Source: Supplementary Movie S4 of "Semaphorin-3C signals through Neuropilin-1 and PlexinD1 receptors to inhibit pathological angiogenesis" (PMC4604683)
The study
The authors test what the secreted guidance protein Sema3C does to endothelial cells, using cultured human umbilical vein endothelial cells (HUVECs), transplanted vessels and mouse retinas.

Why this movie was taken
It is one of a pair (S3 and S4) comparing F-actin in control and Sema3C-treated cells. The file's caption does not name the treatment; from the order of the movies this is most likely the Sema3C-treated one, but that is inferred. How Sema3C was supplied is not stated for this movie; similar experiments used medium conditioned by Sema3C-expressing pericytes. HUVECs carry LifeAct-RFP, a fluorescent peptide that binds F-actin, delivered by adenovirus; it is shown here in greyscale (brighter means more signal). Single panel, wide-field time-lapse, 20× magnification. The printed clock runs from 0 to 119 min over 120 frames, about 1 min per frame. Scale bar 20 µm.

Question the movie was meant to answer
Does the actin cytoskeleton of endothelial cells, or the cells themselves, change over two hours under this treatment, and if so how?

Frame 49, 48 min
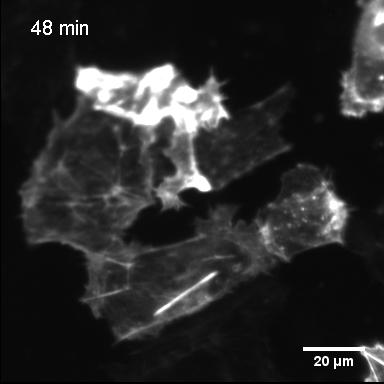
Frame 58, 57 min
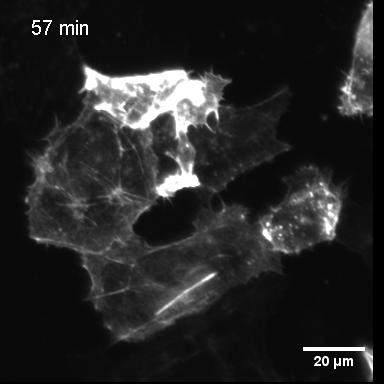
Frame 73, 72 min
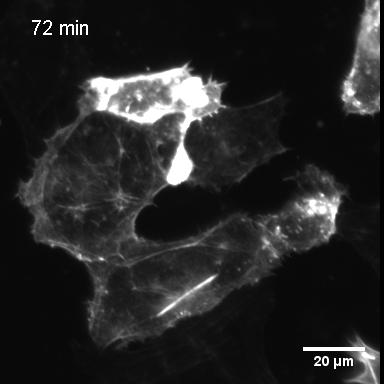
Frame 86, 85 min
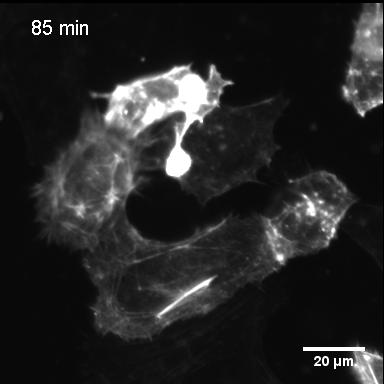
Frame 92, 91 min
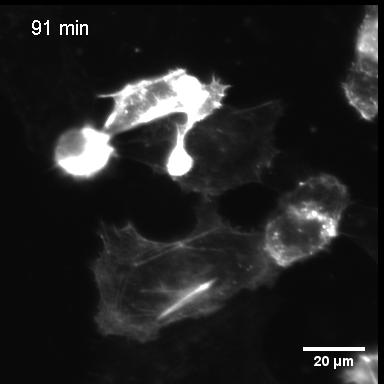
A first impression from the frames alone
The collapsing cell changes its actin layout about 15 min before it rounds. Seen: at 61-64 min the cell has a taut straight lower edge ending in a short bright actin bar at its outer corner. By 68 min the bar is gone. From about 68 to 82 min the outline is smoother and more convex, with a broad rim and curved bundles enclosing star-like nodes. It then rounds between 83 and 90 min. The notes describe the rim as renewed protrusion. Inference: it may instead be a loss of corner anchorage, with load moving from corner-to-corner fibres to a circumferential band that can shorten the whole cell at once. If so, the sudden collapse has a long, visible preparatory phase.

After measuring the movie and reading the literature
Cell edge remodels, then suddenly rounds up
One blood-vessel lining cell lost a bright actin bar at a corner and formed a smooth wide rim before suddenly rounding, but the corner's outline held until the collapse and a neighbour showed a similar rim on its left side without rounding, so the rim is not a reliable warning sign.

What the first reader saw is real, in one cell and one rounding event. What it means could not be tested here: the movie has no adhesion, myosin or DNA marker, and the LifeAct control is too faint and blurred to score.

In this Sema3C-treated field (Fig 5A), a dim spread cell carries a taut lower edge ending in a bright actin bar. The bar brightens from about 51 min, then loses a third of its signal in one frame (230 to 149), while two nodes in the same cell stay constant. It is back to its earlier level by 73 min. The margin then becomes smoother and the rim stands out more. At 83-84 min all 12 sampled angles of the free margin retreat, and the cell is round by about 90 min.

The proposed cause, a corner losing its hold, fits poorly. The corner's outline stayed within 1.2 µm until the collapse, and the lower edge moved 4.6 µm outward past its old bundle. That looks like protrusion over a relaxed edge. The rim gained no actin; its contrast rose because the interior dimmed, about half of it before the bar faded and half after.

Some measurements lean the other way. The upper-left outline drew in by 3-8 µm, one inner arc slid inward at about 0.2 µm/min, and the full rim state appears in this cell only in its last 8 minutes. A steady outline also does not prove sound adhesions beneath it.

The neighbour decides how far this can be taken. Scored the same way on its left side, the lower cell reached the rim state repeatedly, notably at 69-74 min, and was still spread at 119 min. It had also lost a bright edge bundle in the first 8 min. So 2 of 2 cells scored had the rim and 1 of 2 rounded. The rim alone is not a warning sign.

The best reading is routine edge turnover followed by a separate, abrupt contraction. Live HUVECs are known to extend lamellipodia all round while cortical fibres drift inward as arcs (PMC4320108). Sema3C-weakened adhesion may underlie the detachment, as fixed-cell data suggest (Supplementary Figs 5 and 6), but that is inference. Mitosis is unlikely: a nucleus-like dark ball persists in the rounded cell, which blebs without dividing.

The paper reports fibre loss and detachment from this movie, not this sequence. What is left as new is the order of known events in one cell.

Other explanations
1. Loss of corner anchorage shifts load to a circumferential band that then contracts the cell (first reader; about 8%). For: order of events in 1 cell; joint rim state only in its last 8 min; arc drift; upper-left retreat. Against: corner outline stays; lower edge goes outward; rim gains no actin; about half of the rim contrast precedes bar loss; 1 of 2 cells with the rim never rounded.
2. Sema3C weakens adhesions and fibres generally; edge remodelling and later detachment are both outcomes (about 14%, overlaps with the best reading). For: fixed Sema3C cells have fewer fibres, edge F-actin, less vinculin/paxillin in adhesions, and adhesion falls. Against or untested: fixed at 15-30 min, no time order, and the movie's LifeAct control cannot be scored.
3. Mitotic rounding (about 3%). Against: a dark, sharp-edged ball consistent with a nucleus persists at frames 91-95, then blebbing, no division by 119 min. No DNA marker.
4. Light or LifeAct toxicity as full cause (2-3%). Signal falls and bright cells saturate; S3 has no rounding.
5. Pull from, or loss of contact with, the bright neighbour as trigger (2-3%): moves at frames 84-85, the same minute; not orderable at 1 frame/min.
6. Drift, focus or spliced frames: rejected.

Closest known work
Nearest: PMC4320108 (opened), live GFP-actin HUVECs. Same: lamellipodia all round stationary cells, cortical fibres drifting inward as transverse arcs (about 0.1 µm/min, doubled by thrombin), retraction with sudden recoil of cortical fibres. Differs: confluent, thrombin/S1P, no whole-cell rounding in the parts read. Left as new: only the order of these known elements before one rounding under Sema3C, in 1 cell.
PMC4714978 (opened): U2OS arcs flow inward and fuse; untensed fibres disassemble. No rounding.
PMC4604683 (source, opened): detachment and fibre loss, not the lead-up.
PMC8036301 (opened): review of Sema3E-PlexinD1-RhoJ actin loss and adhesion disassembly; no such sequence.
PMC12848307 (not opened, abstract): circumferential actomyosin bundles contract endothelial cells in vessels.
PMC9106588 (not opened, abstract): adhesion loss at mitotic entry.

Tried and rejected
My earlier statement that most of the rim contrast came before bar loss was too strong: a repeat shows about half before, half after. Whole-cell area and solidity by threshold were contaminated by neighbour contacts and not used, including an apparent fall in area in a check. Edge trackers that fell into the dim interior (a check error; a check outliers) were replaced in a check, which finds the visible collapse. Lower-edge column means in a check were noise. Rim/interior after frame 84 is meaningless. The criteria in a check were chosen after seeing the data; four variants gave the same outcome (the neighbour qualifies and does not round). S3 failed as a rim control. Searches found no published rim-then-rounding sequence.

